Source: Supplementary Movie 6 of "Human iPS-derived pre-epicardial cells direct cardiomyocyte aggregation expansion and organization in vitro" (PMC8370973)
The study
The authors differentiate human induced pluripotent stem cells (hiPSCs) into cardiomyocytes (CMs) and pre-epicardial cells (PECs), grow them alone or together in flat and three-dimensional culture, and test how they affect each other.

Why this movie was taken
It is part of the basic description of the CM-spheres, before any PECs are added. hiPSCs were formed into spheres in spinner flasks (45 rpm, 24 h), then driven towards cardiomyocytes with the Wnt activator CHIR99021 (12 µM, 24 h) and the Wnt inhibitor IWP4 (12 µM, 48 h). The spheres are at day 15. Single panel, apparently transmitted light, with no fluorescent marker visible: the dark rounded bodies are the CM-spheres. No electrical pacing is mentioned for this movie. The exact hiPSC line, magnification, frame interval and scale are not given; no clock or scale bar is printed. Many of the file's frames are repeats.

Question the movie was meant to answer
Do unpaced CM-spheres show any movement, and if so, how does it compare from one sphere to another?

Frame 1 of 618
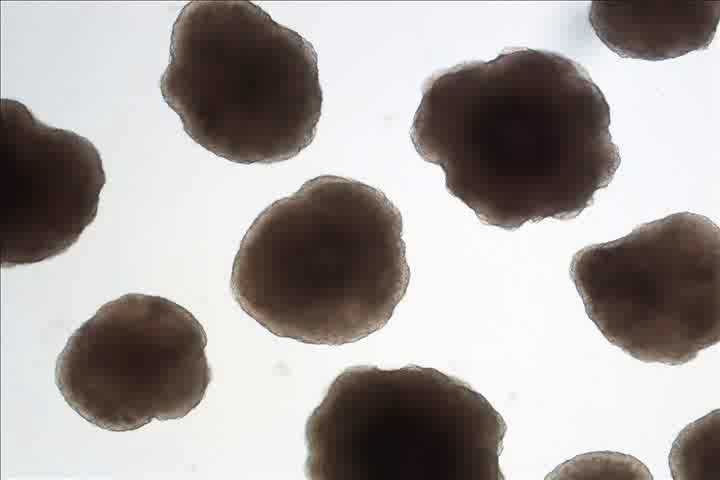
Each dark body is a cardiac microtissue: hiPSCs that clumped in the spinner flask, were pushed towards mesoderm by Wnt activation, then towards the cardiac lineage by Wnt inhibition. By day 15, such cultures usually contain immature cardiomyocytes, which in other work can fire spontaneously because they combine weak resting-potential stabilisation with pacemaker currents and calcium cycling. Each action potential admits calcium, the sarcoplasmic reticulum releases more, and sarcomeres shorten; gap junctions pass the excitation between neighbours, so a well-coupled sphere can contract as one. With no pacing mentioned, the movie asks whether these spheres drive themselves, and whether they share a rhythm.

About ten spheres lie in view, most of them clearly separated by medium. Without tissue bridges, each should have its own pacemaker, so any rhythms need not match. The cells have held together as compact tissues with continuous, sharply bounded rims and few loose cells. The cores transmit little light, mostly because the tissue is thick, so darkness is not evidence of necrosis. Spheres differ in size and lobing, probably from uneven growth or fusion of smaller aggregates. A single frame cannot show whether any sphere is contracting or relaxed; these outlines are the reference for later shape changes.

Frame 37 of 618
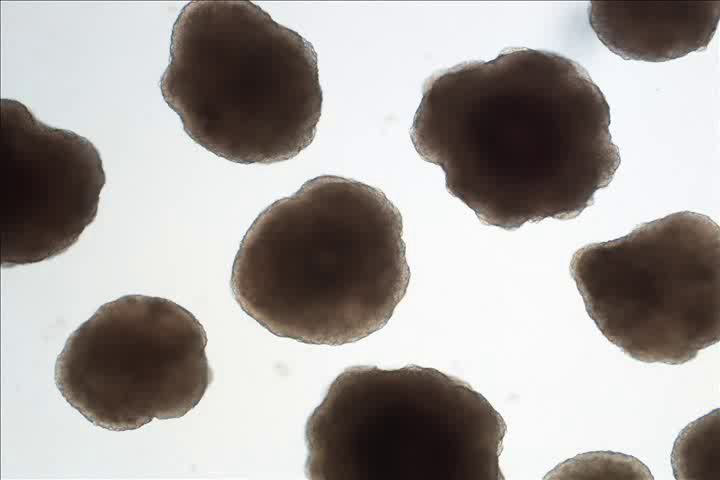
Several of the microtissues are already moving in this stretch, each at its own moment. The smallest whole sphere starts the movie out of its resting shape, with its upper and lower rims bulged outward and the flank facing away from the central sphere drawn in. It returns by about frame 25 and then holds. The sphere in the lower right corner also draws its near flank back over the same frames. Both were probably caught late in a beat, as cardiomyocytes cleared calcium and sarcomeres lengthened.

Other spheres are starting. The small one at the lower edge draws in near frame 23, then pushes a flank outward by 37. The one cut off at the top right lowers its rim from about frame 31, and at 37 the pointed sphere at the right edge pulls its tip in while its upper rim rises. These shifts are about one percent of a sphere's width. They run in different directions while the upper, central, lower lobed and two darkest spheres hold still, so stage drift cannot explain them. Spontaneous contraction is the likeliest cause, but only repetition would exclude passive rocking.

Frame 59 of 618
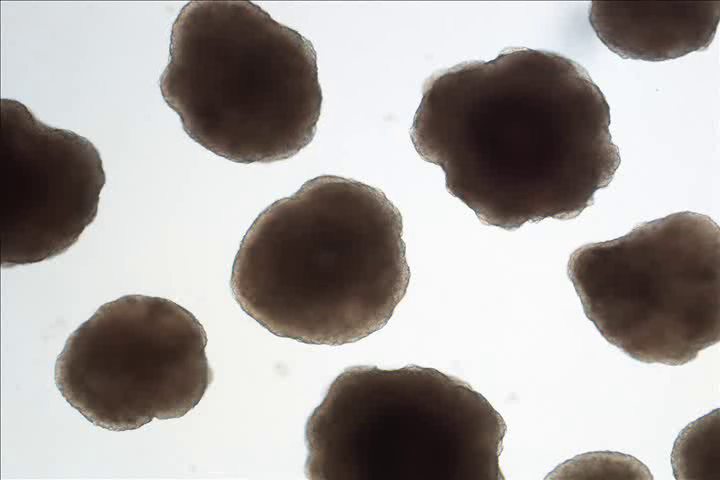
The upper sphere, the one above the centre, twitches here. At frame 45 both its flanks shift toward its large lobed neighbour with almost no change in width. By 51 it is nearly back, and by 59 it has swung slightly past its resting place the other way, with its lower rim lifted. Cardiomyocytes shortening unevenly in a loosely resting sphere would probably tilt it like this, and the swing past rest suggests that different parts shorten or relax at different times, or that the sphere rolls on its support.

The pointed sphere also changes direction within its contraction: its tip, drawn in at frame 37, is back at its resting level by 45 and pushed out beyond it by 51, where it stays to 59. The drawing-in may be the first shortening, and the push may be tissue displaced as contraction reaches other parts; some of this sphere is out of view.

The lower-edge sphere returns close to rest by 59, and the one cut off at the top right lifts its lowered rim, so both probably relax. The large lobed, central and smallest spheres stay still, which argues against stage drift or a shared contraction.

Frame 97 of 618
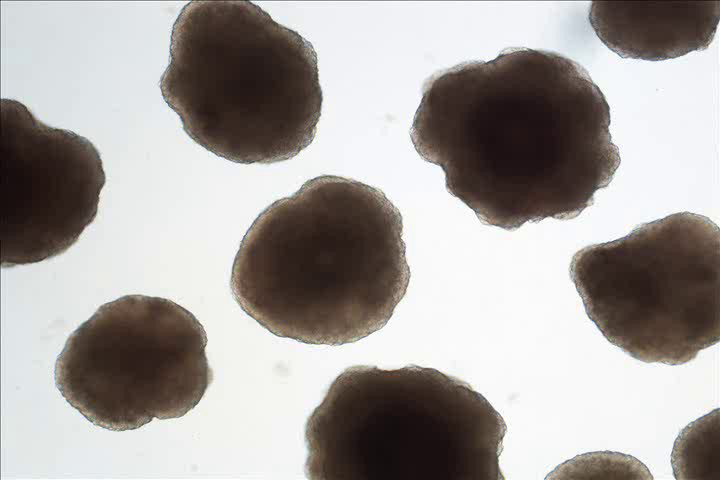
The pointed and upper microtissues both relax to rest in this stretch, closing their first full beats. The pointed sphere's extended tip draws back by frame 65 and is at its resting outline by 73. Having been drawn in, pushed out and then returned, the tissue is more likely to be contracting than settling.

The upper sphere goes further in its reverse swing, away from its large lobed neighbour with the lower rim raised, until about frame 65, then drifts back to its original place by about 79. Its beat therefore has two parts, a quick shift one way and a slower swing the other way, before it rests. Cardiomyocytes probably release tension at different times across the sphere as calcium is cleared, although passive rolling back would also help.

The sphere cut off at the top right lifts its rim more gradually, with most of the return done by frame 65 and the rest trailing on afterwards. From about frame 80 all the spheres rest. The central, large lobed and smallest spheres did not move with any of these relaxations, which fits separate pacemakers.

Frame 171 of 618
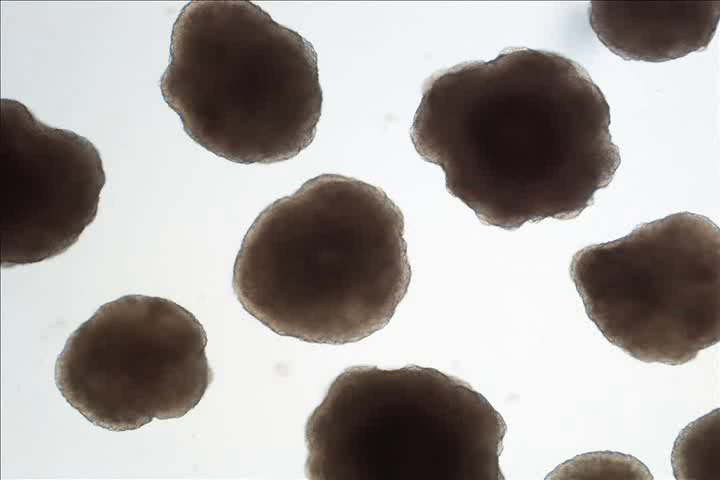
Four microtissues beat in this interval, in turn rather than together. The large lobed sphere below the central one lifts its upper rim by frame 101, shifts sideways by 109 as that rim begins to sink, and is back by about 137. The smallest whole sphere then repeats the movement it was finishing when the movie opened. It begins near frame 121, its upper and lower rims spread while its flanks draw in, its lower rim sinks furthest near 151, and it returns by about 165. It lengthens by about one percent along one axis and narrows by about as much across it, so this sphere really changes shape, which passive rocking alone would not produce.

The sphere cut off at the top right starts a second lowering of its rim from about frame 151 and still holds it at 171. The central sphere, quiet until now, moves at frame 165: both flanks shift toward the large lobed neighbour, and by 171 its upper rim has risen too. With no return yet, this could still be a nudge.

The upper, pointed and two darkest spheres rest throughout, so neither stage drift nor a wave through the medium is likely. Staggered onsets fit a separate pacemaker in each tissue.

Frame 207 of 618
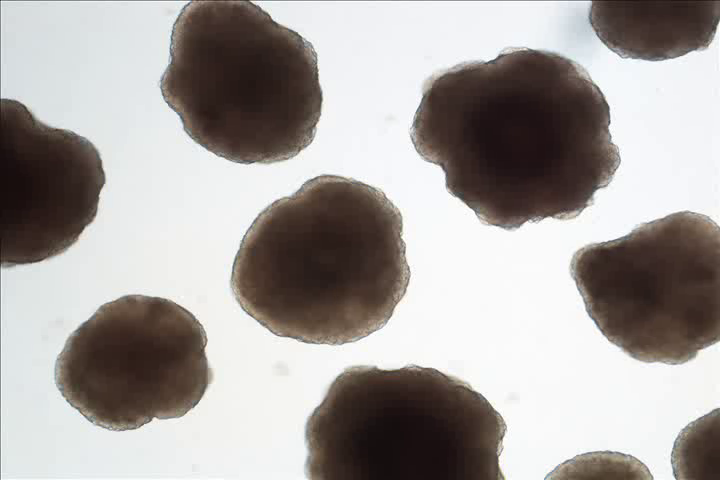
The central microtissue relaxes here, completing the movement that began by frame 165. It stays displaced to about 179, with its upper rim still rising a little, then its flanks return by 185 and its upper rim sinks more slowly, with a small residue still visible at 207. The tissue keeps almost the same width, so it tilts and shifts as a whole. A quick return followed by a slow tail fits falling calcium and tension, then passive settling back onto the support; a single cycle cannot fully separate a beat from a nudge.

The sphere cut off at the top right lifts its rim between about frames 185 and 193, closing its second beat. It did the same at about 59, some 126 frames earlier, so its own contraction is repeating.

At 207 the pointed sphere pulls its tip in and raises its upper rim again, exactly how its first beat opened, 170 frames earlier. The upper, smallest and large lobed spheres rest. The picture renews about every seventh file frame, fairly evenly, so frame spacings can be compared between spheres even though real rates cannot be given.

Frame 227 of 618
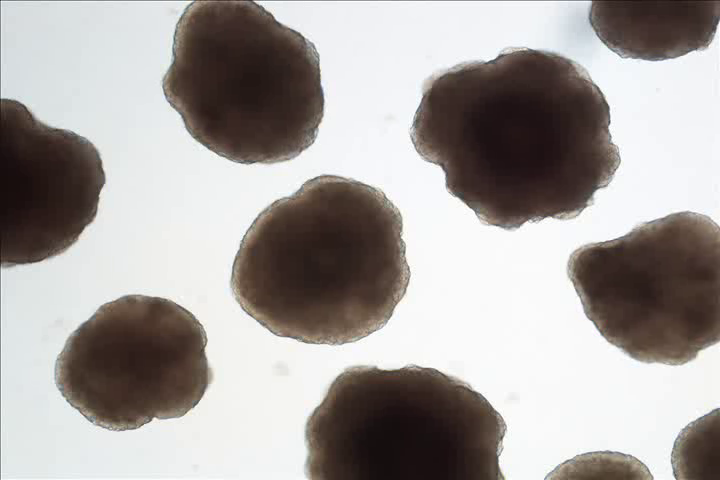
Two microtissues now repeat their earlier movements, which makes spontaneous beating the best explanation. The pointed sphere, its tip drawn in at frame 207, brings the tip back to its resting level by 213 and pushes it beyond by 221, holding it there to 227. The order is the same as in its first beat. The upper sphere then shifts both flanks toward its large lobed neighbour at 227, the direction and size of its first twitch, again with almost no change in width. A random nudge would be unlikely to reproduce each sphere's own path. More probably, the same cardiomyocytes shorten along the same unevenly arranged tissue and tilt the sphere the same way each time.

The upper sphere's two onsets are about 182 frames apart and the pointed sphere's about 170. The pointed sphere led by roughly 8 frames the first time and 20 now, so the gap between them is changing, as expected of two similar but independent rhythms with no tissue joining them. The large lobed and smallest spheres stay still, and the central one only finishes settling, so stage drift does not explain the movements.

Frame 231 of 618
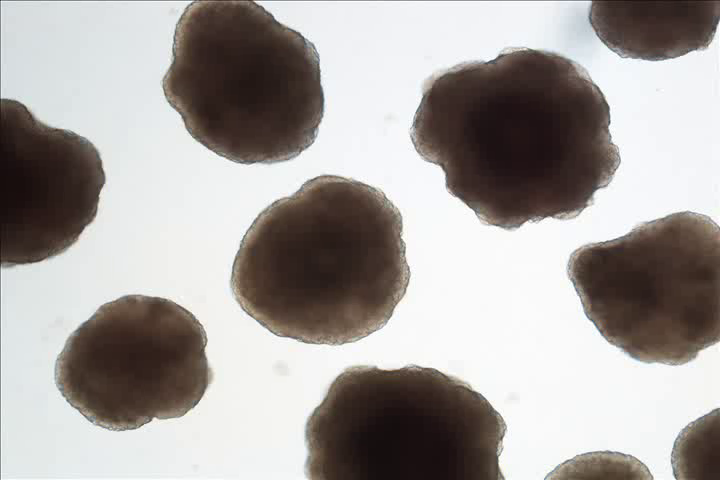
The microtissues show no new contraction or relaxation over these few frames. The upper sphere keeps the displaced position it reached by frame 227, with neither flank coming back, and the pointed sphere's tip stays extended. Both are therefore still in what I have taken as the active phase, so the second cycle of each remains incomplete. The cardiomyocytes may still be holding tension before calcium is cleared, but a sphere that had simply settled into a new position would look the same. The upper sphere's return would be the more telling evidence for a beat.

The central, large lobed and smallest whole spheres also keep their outlines, so no contraction has spread through the group. With so few frames, some probably repeats, this pause says nothing reliable about how long a contraction lasts or whether the quiet spheres can beat.

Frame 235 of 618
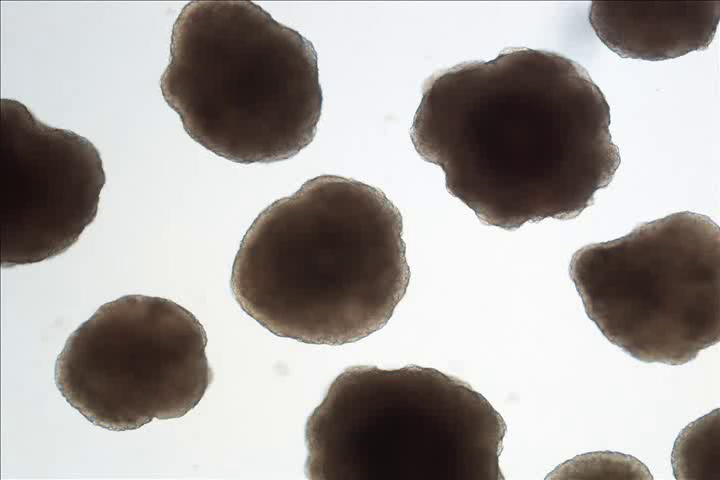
The upper and pointed microtissues both begin to relax here, within the same renewed image. The upper sphere's flanks come back from its large lobed neighbour with almost no change in width, and its lower rim lifts slightly beyond its resting level, as it did at the matching moment of its first beat. The pointed sphere draws most of its extended tip in. Neither is quite at rest yet: after its first twitch the upper sphere swung past rest before settling. A second movement along the same path in each sphere is best explained by spontaneous beating, with calcium probably being pumped back into the sarcoplasmic reticulum and out of the cells so that sarcomeres lengthen.

The two returns run in opposite directions while the central, large lobed and smallest whole spheres hold still, so stage drift cannot account for them. In the first cycle the upper sphere came back clearly before the pointed one; now they return together. With no tissue joining them, that change in relative timing fits two rhythms drifting past each other rather than coupling.

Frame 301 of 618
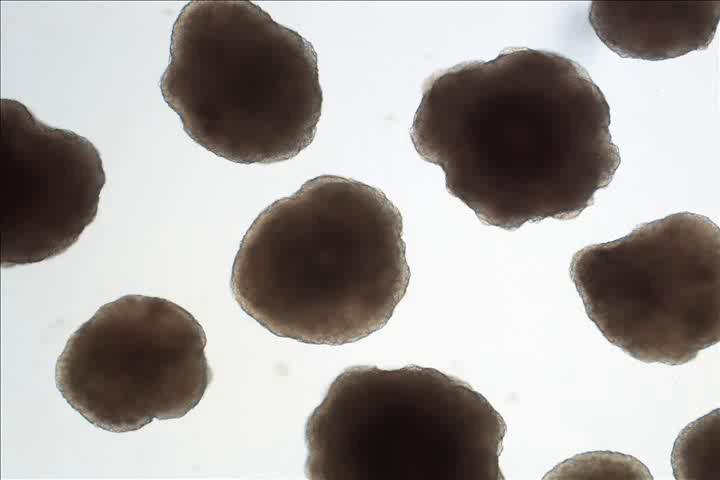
The upper microtissue first finishes its beat: it swings past rest, away from its large lobed neighbour with its lower rim lifted, until about frame 249, and is back by about 263. This repeats its first cycle in both parts, so the reverse swing belongs to the beat. The pointed sphere is also at rest by about 241.

The sphere in the lower right corner then beats, pushing its near flank outward by 249 and drawing it back by about 277. As it finishes, the small sphere at the lower edge starts, drawing in at about 277 to 283 and pushing its far flank outward by 297. Its first beat also began just as the corner sphere relaxed. Both are cut off by the field, so contact out of view is possible, but two coincidences do not show coupling.

The smallest whole sphere begins its next beat near frame 269, about 148 frames after the last. Its upper and lower rims spread and its flanks draw in. By 297 the upper rim has sunk back while the lower rim stays low, as in the previous cycle, so it is near the end of its active phase at 301. The central and two darkest spheres stay still.

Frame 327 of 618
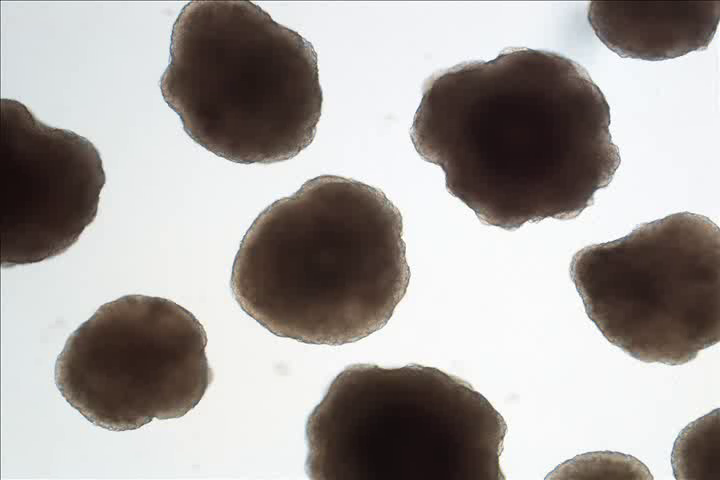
The smallest whole microtissue relaxes here. Its lower rim lifts and its flanks move back out by frame 305, and it is near its resting outline by about 311. The release takes only a small part of the beat that began near 269: cardiomyocytes held or passed on tension for several renewed images, then let go quickly, as expected when calcium falls across a well-coupled tissue. The small sphere at the lower edge also returns, its outward flank drawing back by about 311 to 319.

Two other spheres then start together at frame 325. The large lobed sphere below the central one lifts its upper rim, exactly as it did at about 101, so this opens its second beat some 224 frames after the first. The sphere cut off at the top right begins to move its near flank, the way its earlier beats opened; the pause since its last start is about 174 frames, longer than the 126 or so before it, so its pacemaker is less steady. The shared start is probably chance, since their previous beats began about 50 frames apart.

The upper, pointed, central and two darkest spheres rest.

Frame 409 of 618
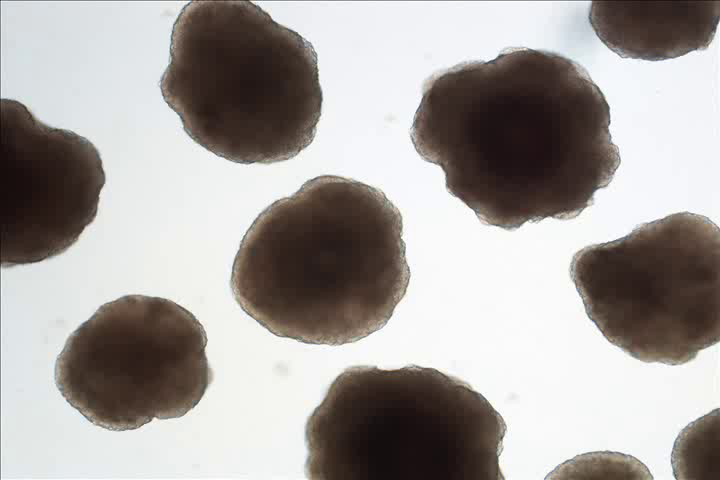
The large lobed sphere below the central one completes its second beat early in this interval. By frame 333 its raised upper rim is sinking and the whole tissue shifts sideways, with the flank toward the smallest sphere drawn in, and by 355 to 361 it is back near rest. The same two steps, lift then sideways shift, occurred in its first beat, so one contraction probably starts in one part of the tissue and is completed by another, or the sphere rolls as it shortens.

The sphere cut off at the top right beats alongside it, its rim fully lowered by about frame 347 and lifted again by 361, with a slow tail afterwards. The two relax almost together here, but they did not in their earlier beats, so this looks like two independent rhythms crossing.

The central sphere, closest to the lobed one, does not follow it, so the contraction does not spread through the medium. From about 370 all the spheres rest to frame 409. The pointed sphere has stayed quiet for about 200 frames since its last onset, longer than the 170 between its first two, so its pacemaker is not strictly regular.

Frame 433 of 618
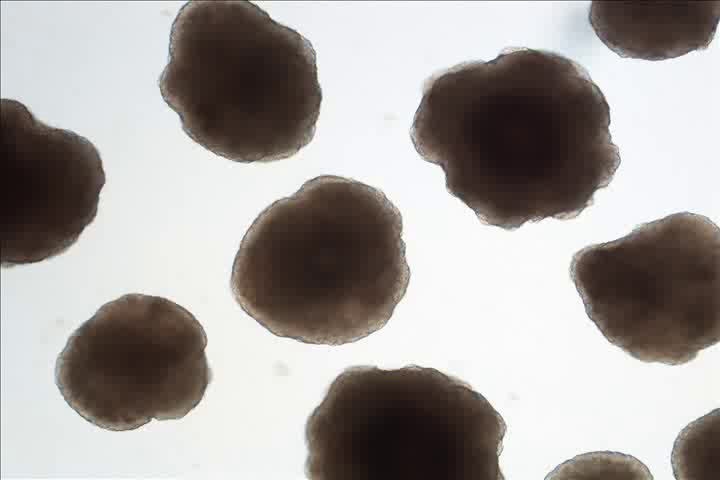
The upper microtissue makes its third twitch here, seen from the start. It rests at frame 409, shifts both flanks toward its large lobed neighbour at 411, comes back by 417, and from 425 to 433 swings past rest the other way with its lower rim lifted. The path is that of its two earlier beats. The onsets, near 45, 227 and 411, are 182 and 184 frames apart, so this sphere runs on a very steady rhythm, as expected if one dominant group of pacemaking cardiomyocytes drives the whole well-coupled tissue.

The smallest whole sphere starts another beat near frame 425: its upper rim lifts by 431, its lower rim spreads a little and its flanks draw in, as before. This start comes about 156 frames after its last, against 148 previously, so it is also fairly regular but faster than the upper sphere. Different intervals in neighbours separated only by medium are strong evidence that each has its own pacemaker.

The central, pointed, lower lobed and two darkest spheres hold still, which rules out stage drift.

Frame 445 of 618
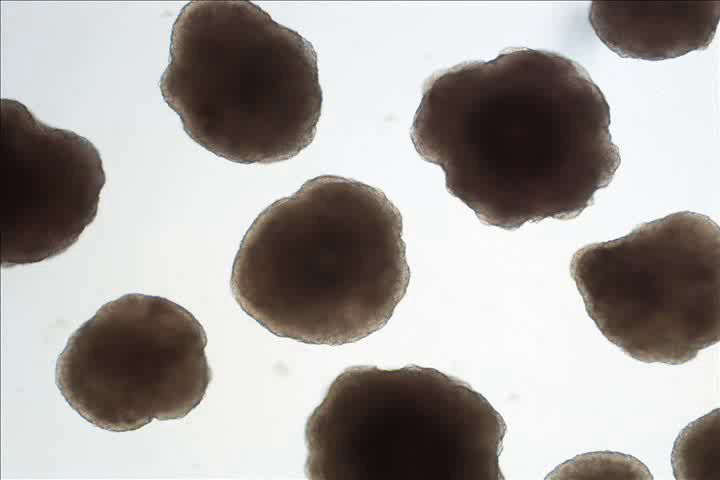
The upper microtissue settles back to rest here, ending its third beat. Its lifted lower rim sinks by frame 439 and its flanks drift back toward the large lobed neighbour by 445. This is the recovery from the reverse swing, as near frames 79 and 263, and not a new contraction. Its slow steady rhythm therefore stands.

The smallest whole sphere is still in its active phase. It keeps its upper rim raised, and by 445 its lower rim pushes outward while its outer flank draws further in, so it grows longer in one direction and narrower across. Cardiomyocytes shortening across the sphere would squeeze it into this shape, since tissue keeps its volume.

At 445 the pointed sphere pulls its tip in and raises its upper rim, which is how its first two beats opened, so a third has probably begun. It comes about 238 frames after the second, against 170 between the first two: this pacemaker is irregular or sometimes fails to drive a visible contraction. The central, lower lobed and two darkest spheres stay still.

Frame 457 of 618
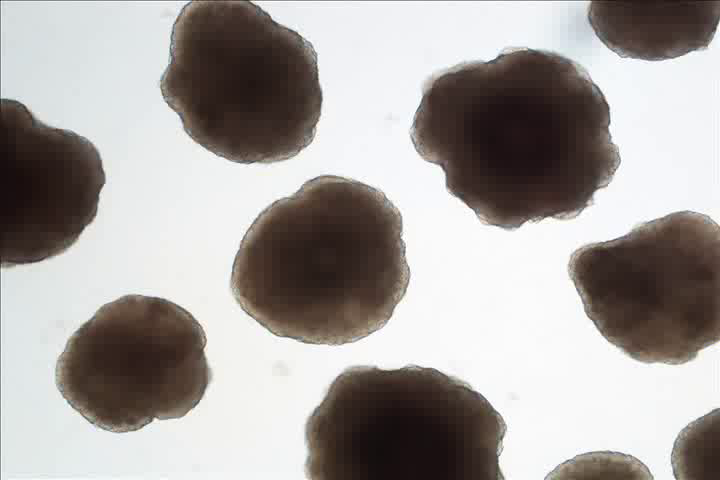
The pointed microtissue goes on with its third beat. The tip, drawn in at frame 445, is pushed out past its resting level by 453, and the flank below it moves out too. The order, drawing-in and then extension, is the same as in its first two beats, so the same cardiomyocytes probably contract in the same sequence each time, even though the pauses between beats differ.

The smallest whole sphere passes into the second part of its beat by 453: its upper rim sinks back to rest while its lower rim stays pushed out and its outer flank stays drawn in, so the whole tissue now sits slightly lower. This was the stage just before release in its earlier cycles.

The sphere cut off at the top right begins to move its near flank at about 453, the start of a fourth beat, about 128 frames after the last began. The upper sphere rests, and the central, lower lobed and two darkest spheres do not move. Three spheres are thus active at once but at different stages, so their overlap is not a shared contraction.

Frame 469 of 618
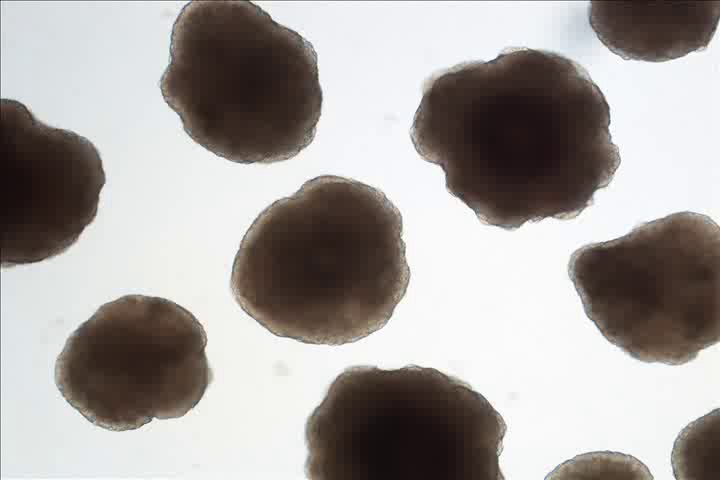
The smallest whole microtissue relaxes here. Its lower rim lifts back by frame 459 and its flanks widen again, so by 467 it has its resting shape. The upper rim hardly moves because it had already returned. This closes the beat that began near 425, with the same stages and about the same length as its earlier ones; cardiomyocytes probably release tension across the whole sphere at once as calcium is cleared.

The sphere cut off at the top right lowers its rim from 459 and has it fully down by 467, the active phase of its fourth beat. The central sphere, which moved within the same stretch as one of this sphere's earlier beats, stays still, so that coincidence was probably chance.

The pointed sphere reaches full extension at 459 and keeps its tip out to 469, but the flank below and the upper rim have begun to come back by 467, so relaxation has started in part of the tissue. The upper, lower lobed and two darkest spheres show no movement, and the group still shares no contraction.

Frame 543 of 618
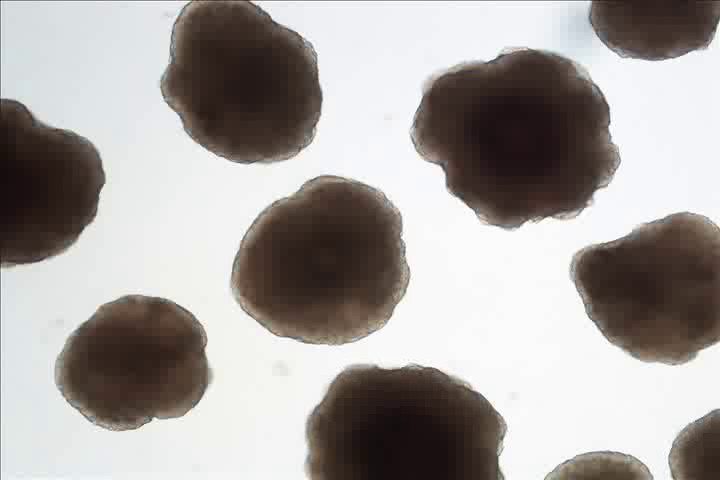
The pointed microtissue relaxes from its third beat early in this interval. Its tip draws back by frame 473 and it is at rest by about 481. Three beats along one path, each a drawing-in, an extension and a return, make passive rocking very unlikely: the same cardiomyocytes probably shorten in the same order each time, then release tension as calcium is cleared.

The sphere cut off at the top right holds its rim down to about 481 and lifts it by 487, with a slow tail to about 501, closing its fourth beat. The other spheres then rest together for several renewed images, which is the longest quiet stretch since frame 370.

Two begin again near the end. The sphere in the lower right corner pushes its near flank outward at 537, about 288 frames after its last start. The large lobed sphere below the central one lifts its upper rim at 543, some 218 frames after its second beat began and 224 between the first two, so its slow rhythm is fairly steady. The central, upper, smallest and two darkest spheres show no movement.

